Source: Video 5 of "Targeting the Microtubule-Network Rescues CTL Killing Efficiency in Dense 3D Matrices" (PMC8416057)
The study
The authors embed primary human cytotoxic T lymphocytes (CTLs; CD8+ T cells activated with anti-CD3/CD28 beads) in 3D bovine type I collagen gels of 2, 4 or 5 mg/ml, and study their migration and their killing of tumour cells.

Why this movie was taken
It is the 4 mg/ml example in a set following the nucleus of CTLs in the three gels. No inhibitor is listed. Histone 2B-GFP labels nuclei (green); LifeAct-mRuby labels actin (red). The collagen is not labelled. Light-sheet microscopy, 20× objective, one frame every 30 s for 30 min. This is a single 3D Imaris view inside a grid box. Imaris surface tracking follows the nucleus; the line is its trajectory, coloured by speed (rainbow scale at lower right, 0.01 to 0.3 µm/s). Scale bar 10 µm.

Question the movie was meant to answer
What does the shape of the nucleus do over time in a CTL in this gel, and is there any relation between its shape and the cell's speed?

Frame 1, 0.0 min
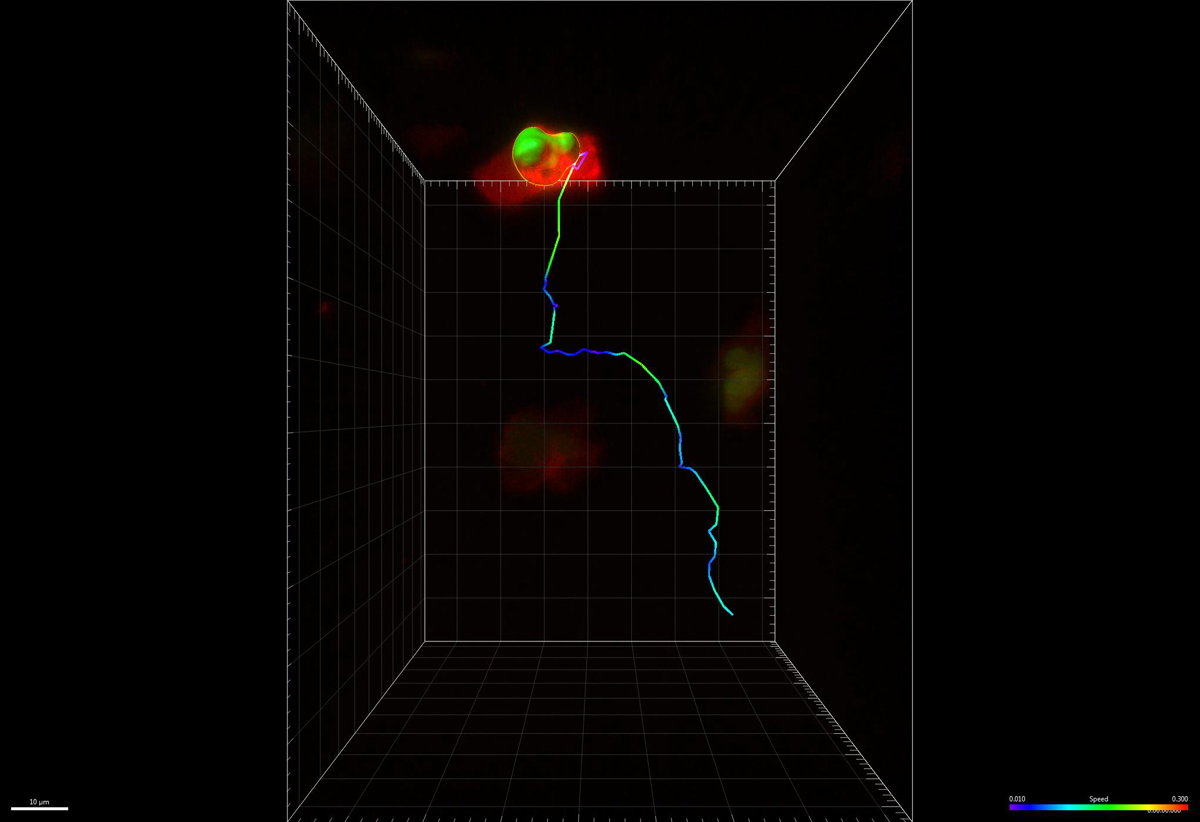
This is a primary human CD8+ killer T cell moving through a dense, unlabelled mesh of type I collagen. In 3D matrices, T cells generally crawl amoeboid-style: actin polymerisation pushes out the front, actomyosin contraction squeezes the body and rear, and the cell threads existing gaps with little matrix digestion. The nucleus is the largest and stiffest part, so pores narrower than it should force it to deform or hold the cell back. Histone 2B-GFP reports the shape of the chromatin and LifeAct the F-actin around it, so the movie tests whether nuclear deformation goes with changes in speed.

The tracked cell starts with a nucleus that is already not round: a large lobe and a smaller one are joined across an indentation. That could reflect local confinement or the natural folding of an activated T cell nucleus; one frame cannot separate these. F-actin is strongest beside and below the nucleus, and a broad, dimmer extension lies on the other side; which end leads cannot yet be assigned. The track shows the whole 30 min in advance, except for its very start, which the nucleus hides. It alternates faster runs of roughly 0.15–0.2 µm/s with slow, sharply turning stretches. Dimmer neighbouring cells share the gel.

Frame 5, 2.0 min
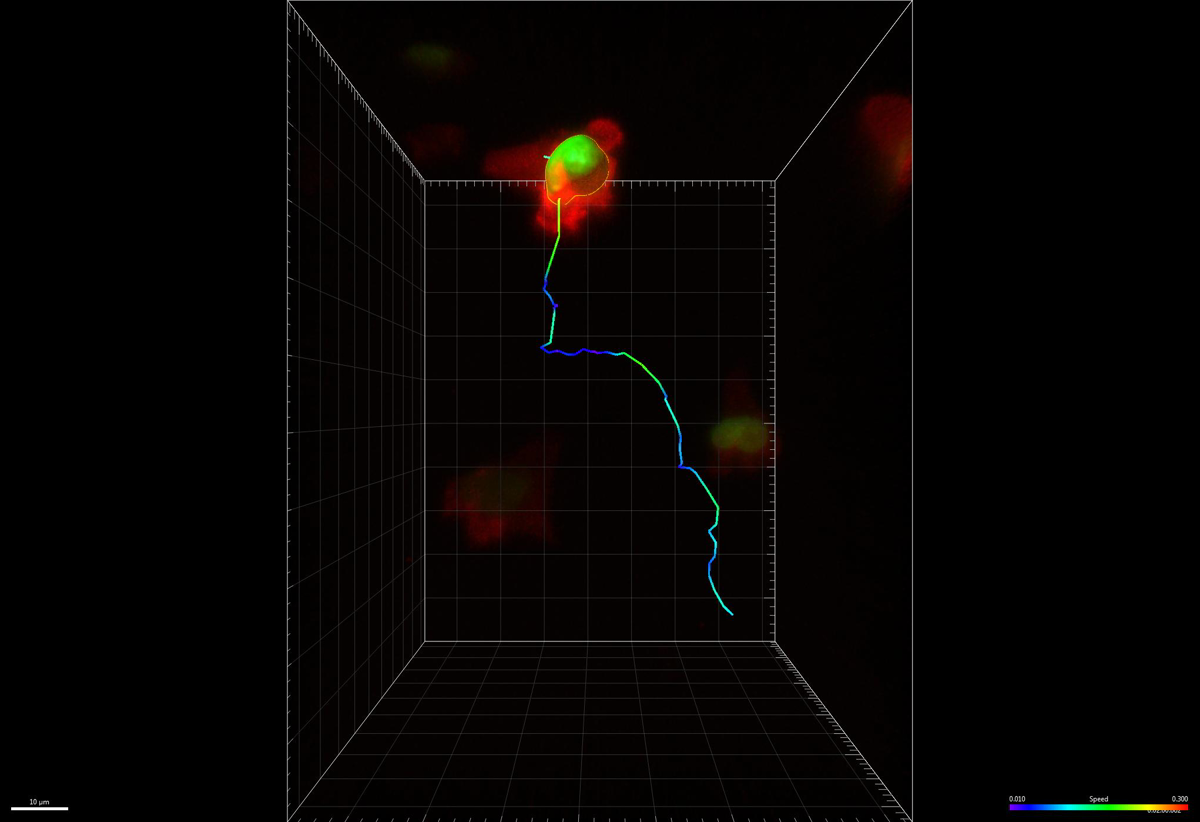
The killer T cell appears to be choosing a new direction: its nucleus changes shape repeatedly while shifting only about 5–6 µm. The chromatin goes from two lobes to a long, three-lobed bar at 1.0 min, then gathers into a compact body by 2.0 min. Reshaping within 30 s steps suggests a pliable nucleus, probably pushed by actomyosin and nearby fibres, although a bar turning end-on would also look compact.

The nucleus first shifts away from the broad, dim F-actin extension, which is therefore probably the old rear. Spiky F-actin projections form on the side of the nucleus away from the upcoming path. A point then emerges on the path side at 1.5 min and broadens by 2.0 min, as the nucleus tapers toward it. This is probably the new leading edge; the smooth, rounded actin lobe opposite could be a bleb or a retracting protrusion.

The nucleus moves about 3.5 µm in the first 30 s, near 0.12 µm/s, then slows to roughly 0.05 µm/s while it stretches into the bar. The greatest elongation therefore falls in a slow phase, which is only one instance.

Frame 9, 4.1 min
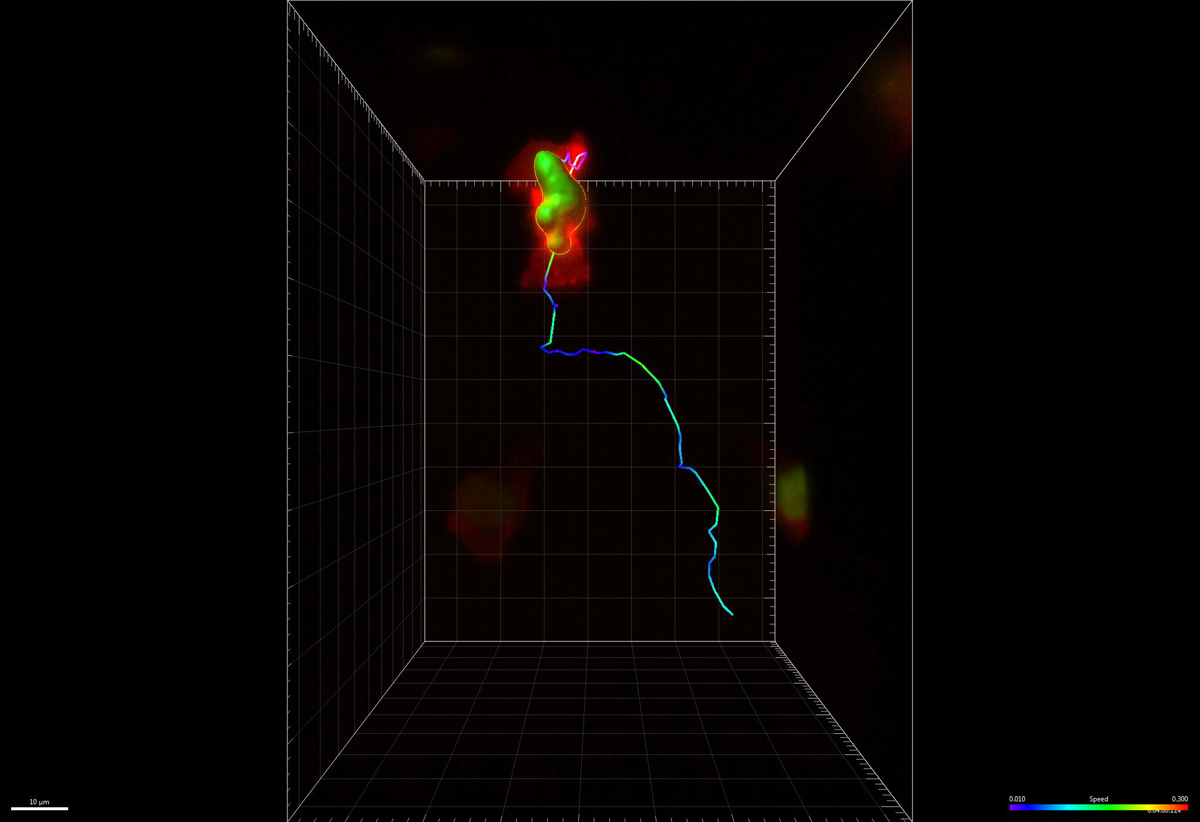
The killer T cell settles on its new direction and starts moving, taking its nucleus around a bend. At 2.5 min the nucleus stretches both ways, to about 20 µm: a thin part points along the path while a large lobe swings back into the opposite, spiky, actin-rich side. That side was therefore more than a retracting protrusion, and probably a competing front. The nuclear tip then stalls until 3.1 min.

From 3.1 min the rear lobe is drawn forward and the nucleus shortens into a kidney shape, then becomes a knobbly rod aligned with the path by 4.1 min, moving at roughly 0.13 µm/s. The bend stays nearly in place as chromatin passes it, which suggests a fixed collagen obstacle, though the fibres are unseen. The old, dim rear extension shortens throughout. Ahead of the nucleus the ragged front gives way at 3.6 min to a smooth, rounded F-actin lobe about 9 µm across, shaped like a bleb, and by 4.1 min to a flatter fan. By then a small bud of chromatin has entered this front, with bright F-actin on both sides of its neck.

Greatest elongation precedes the speed-up, but the nucleus is still elongated while moving fast.

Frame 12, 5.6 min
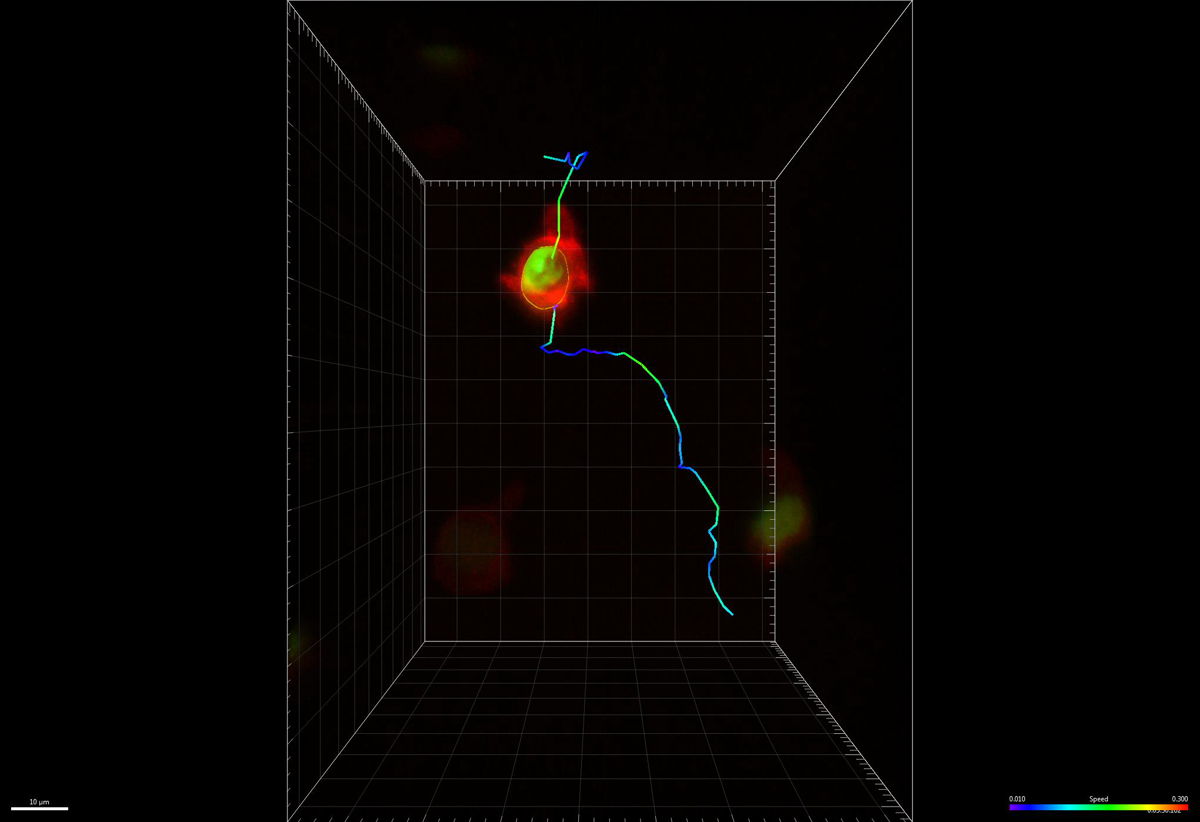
The killer T cell squeezes its nucleus through what is probably a narrow collagen pore, then rounds up and slows. The small leading bud of chromatin at 4.1 min becomes the largest lobe by 4.6 min, joined to two rear lobes by a waist roughly 5 µm wide. That waist stays almost in place while chromatin shifts from behind it to ahead of it, and by 5.1 min the whole nucleus lies beyond it. This fits a fixed constriction better than random folding, although the fibres remain unseen. F-actin is brightest at the two sides of the waist, and at 5.1 min along the rear of the nucleus, where it could pinch and push the chromatin forward.

Once through, the nucleus becomes compact within 30 s, suggesting elastic recoil, though a lobe turned end-on could add to this. An F-actin-rich tail trails at 5.1 min and shortens by 5.6 min, probably a contracting uropod. Short side projections suggest the cell is again probing for a path.

The nucleus advances about 5–7 µm per step while deformed, close to 0.2 µm/s and its fastest so far, then only about 2 µm once rounded. Here deformation accompanies speed, unlike the stretched but slow nucleus earlier, so elongation alone does not predict slowing.

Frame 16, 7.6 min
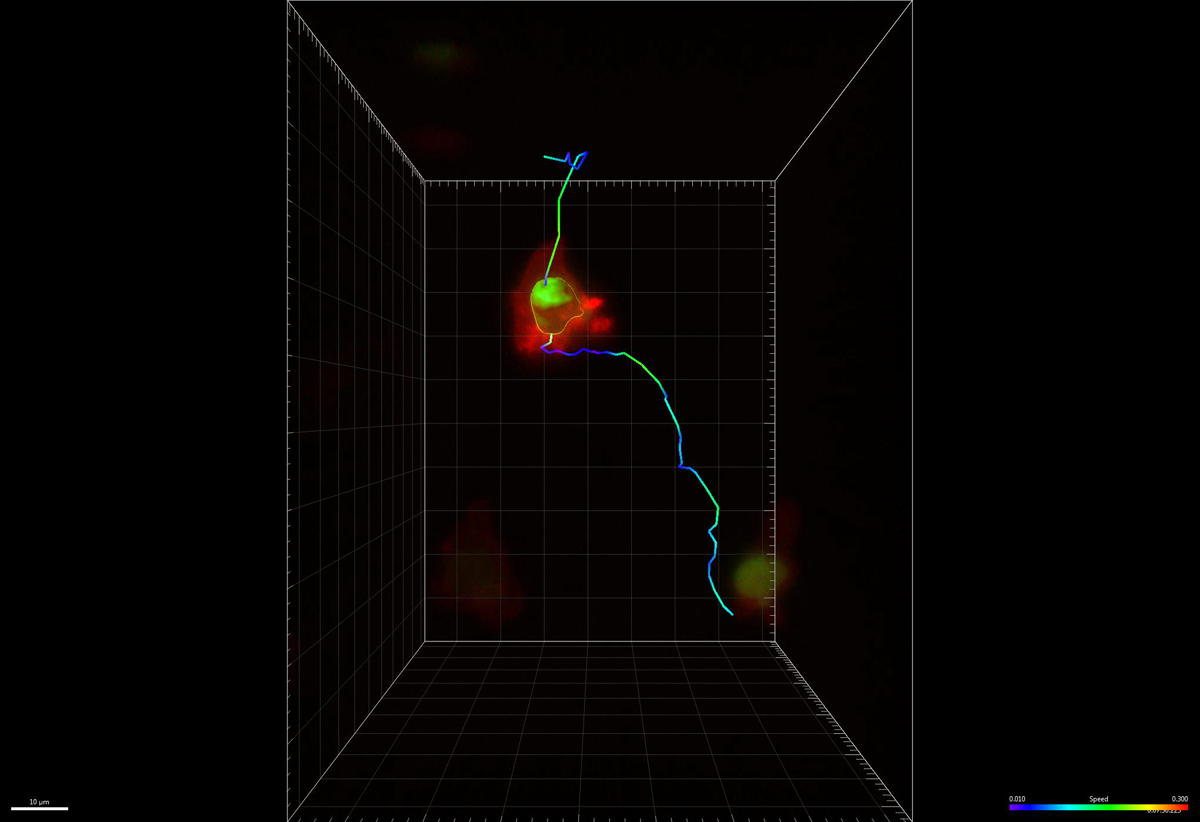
The killer T cell has paused to explore: several protrusions compete around its front and sides while the nucleus creeps forward about 5 µm in 2 min, roughly 0.04 µm/s. F-actin spikes build on one flank of the front by 6.6 min, flare on both sides at 7.1 min, and by 7.6 min two short fingers reach out on the opposite flank. With pushing divided among directions, the cell probably cannot build one dominant front; it may also be testing pores too narrow to enter.

The nucleus stays compact through 7.1 min, then at 7.6 min its outline forms a small beak toward the new fingers. Actin forces or local confinement could be pulling or pushing chromatin that way, but F-actin overlies this side, so the surface there is less certain.

The actin tail persists and follows the nucleus, so the cell keeps its front–rear polarity even while it searches. A rounded nucleus thus coincides with slow movement here, more likely marking a search phase than causing the slowing.

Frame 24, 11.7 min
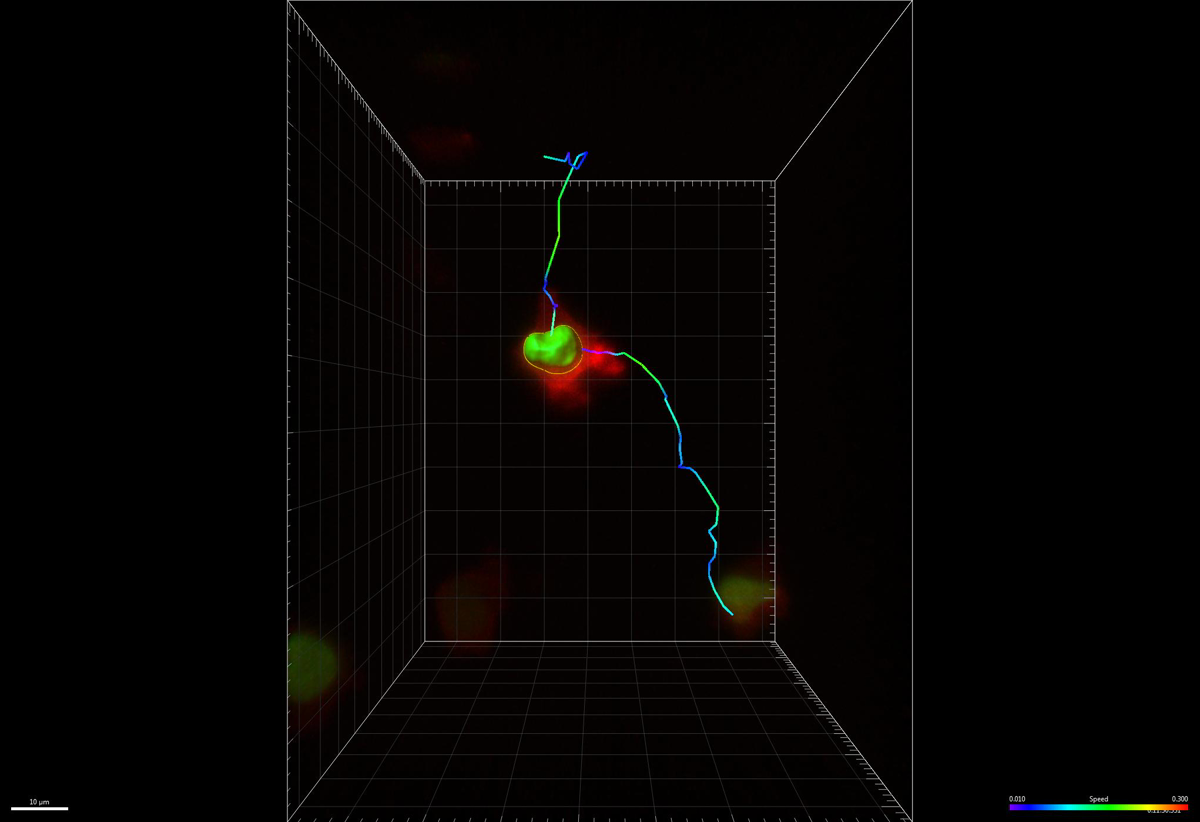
The killer T cell ends its pause with one short lunge, then stalls again while it picks a new direction. Before the lunge, the compact nucleus pushes a small knob of chromatin, nearly 4 µm wide, out of its forward side at 9.2 min, with bright F-actin beside the knob. By 9.7 min the nucleus has jumped about 5–6 µm (near 0.17 µm/s) and bent like an elbow. Its F-actin-rich rear stays behind, then shrinks toward the nucleus by 11.7 min, so the nucleus apparently moved first and the rear, probably contracting, followed.

The nucleus then spreads sideways into a two-lobed bar at 10.2 min, one lobe pointing away from the coming path, and gathers into a notched, compact body while creeping at only about 0.03 µm/s. F-actin first bulges straight ahead, along the old direction, at 10.7–11.2 min; only by 11.7 min do bright fingers extend along the future path, probably a new front. The cell thus seems to try carrying straight on before it turns.

The fingers seen here at 7.6 min had retracted by 9.7 min, so early probes need not win. Again the nucleus is longest as the cell slows, suggesting that stretching marks turning as well as squeezing.

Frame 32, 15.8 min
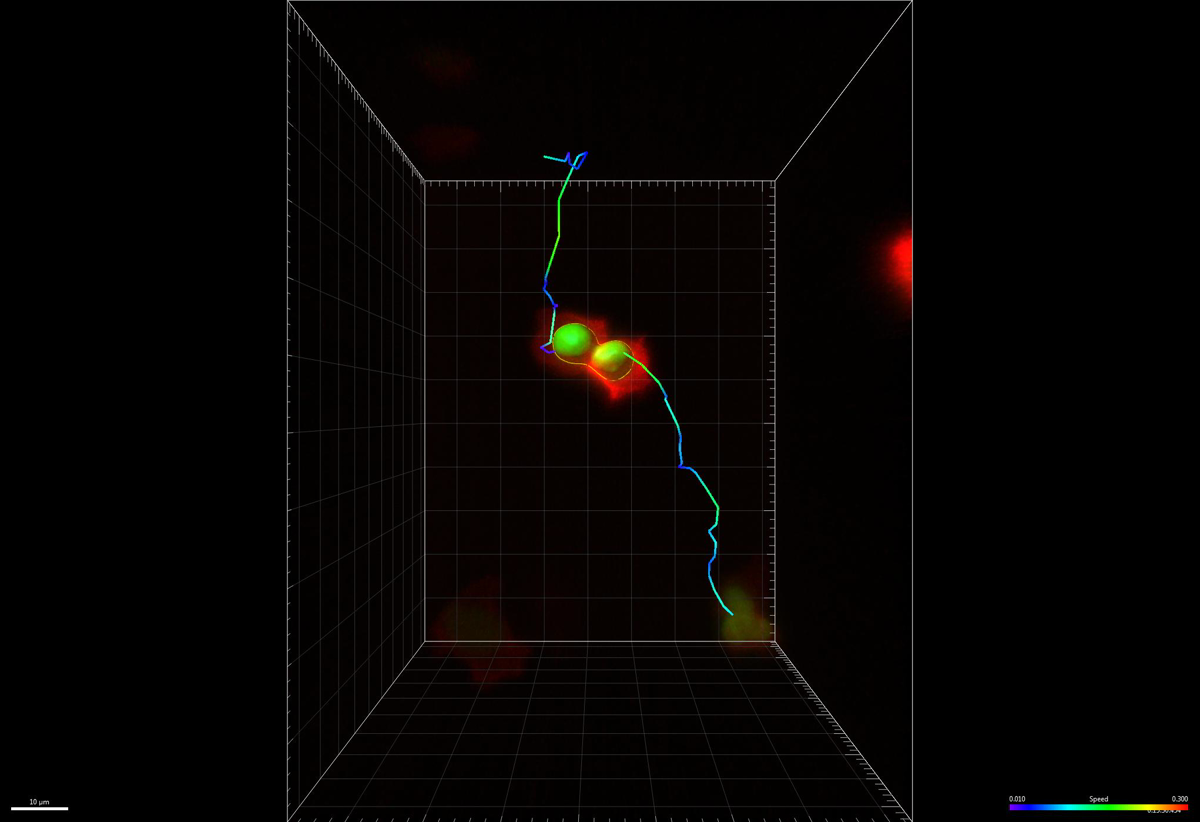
The killer T cell commits to the new path and threads its nucleus through another probable pore, this time slowly. F-actin gathers on the path side at 12.2 min while the side protrusion shrinks. By 13.2 min the compact nucleus has pushed a small chromatin bud into that actin-rich front, confirming it as the leading edge.

The bud then grows as the rear lobe shrinks, until by 15.8 min two rounded lobes of nearly equal size flank a neck. The neck, about 4–5 µm wide, shifts by only about 1 µm as chromatin passes it, which again suggests a fixed collagen constriction. One lobe growing gradually at the other's expense argues against cell division. F-actin at the neck is brighter than in most of the cell, as at the first waist. Front traction and rear contraction probably drive the transfer, and this actin may help.

The nucleus advances only about 0.03 µm/s, whereas the earlier squeeze through a waist of about 5 µm was fast. The neck is hardly narrower this time, so its width alone is unlikely to explain the slowness; the fibres may yield less, or the cell may pull less hard.

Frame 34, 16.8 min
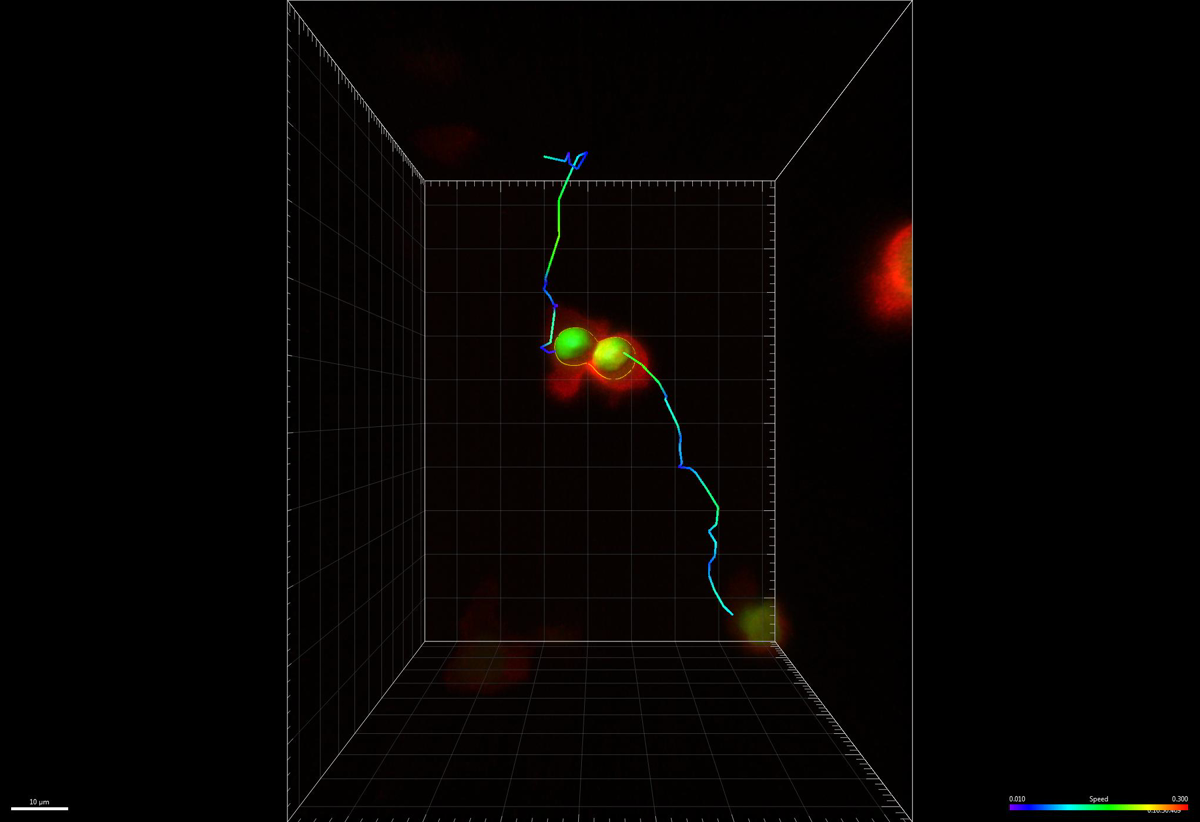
The killer T cell stalls halfway through the pore, with its nucleus held as a dumbbell for the full minute. The two chromatin lobes, each about 7 µm across, stay nearly equal and the neck stays in place, so almost no chromatin crosses and the nucleus advances less than about 1 µm. Forward pull and rear squeeze are probably balanced by the stiffness of the bent nucleus and by the unseen fibres around its neck.

The actin cortex does change. The spikes at the front retract into a smoother cap, while a rounded F-actin lobe swells from the rear flank by 16.3 min and persists. It could be a rival protrusion, or a bleb pushed out by pressure as the rear contracts behind the plug. F-actin also stays bright along one side of the neck, where it may help to pinch or push the nucleus.

Strong deformation again coincides with near-arrest, fitting a tight pore that limits speed.

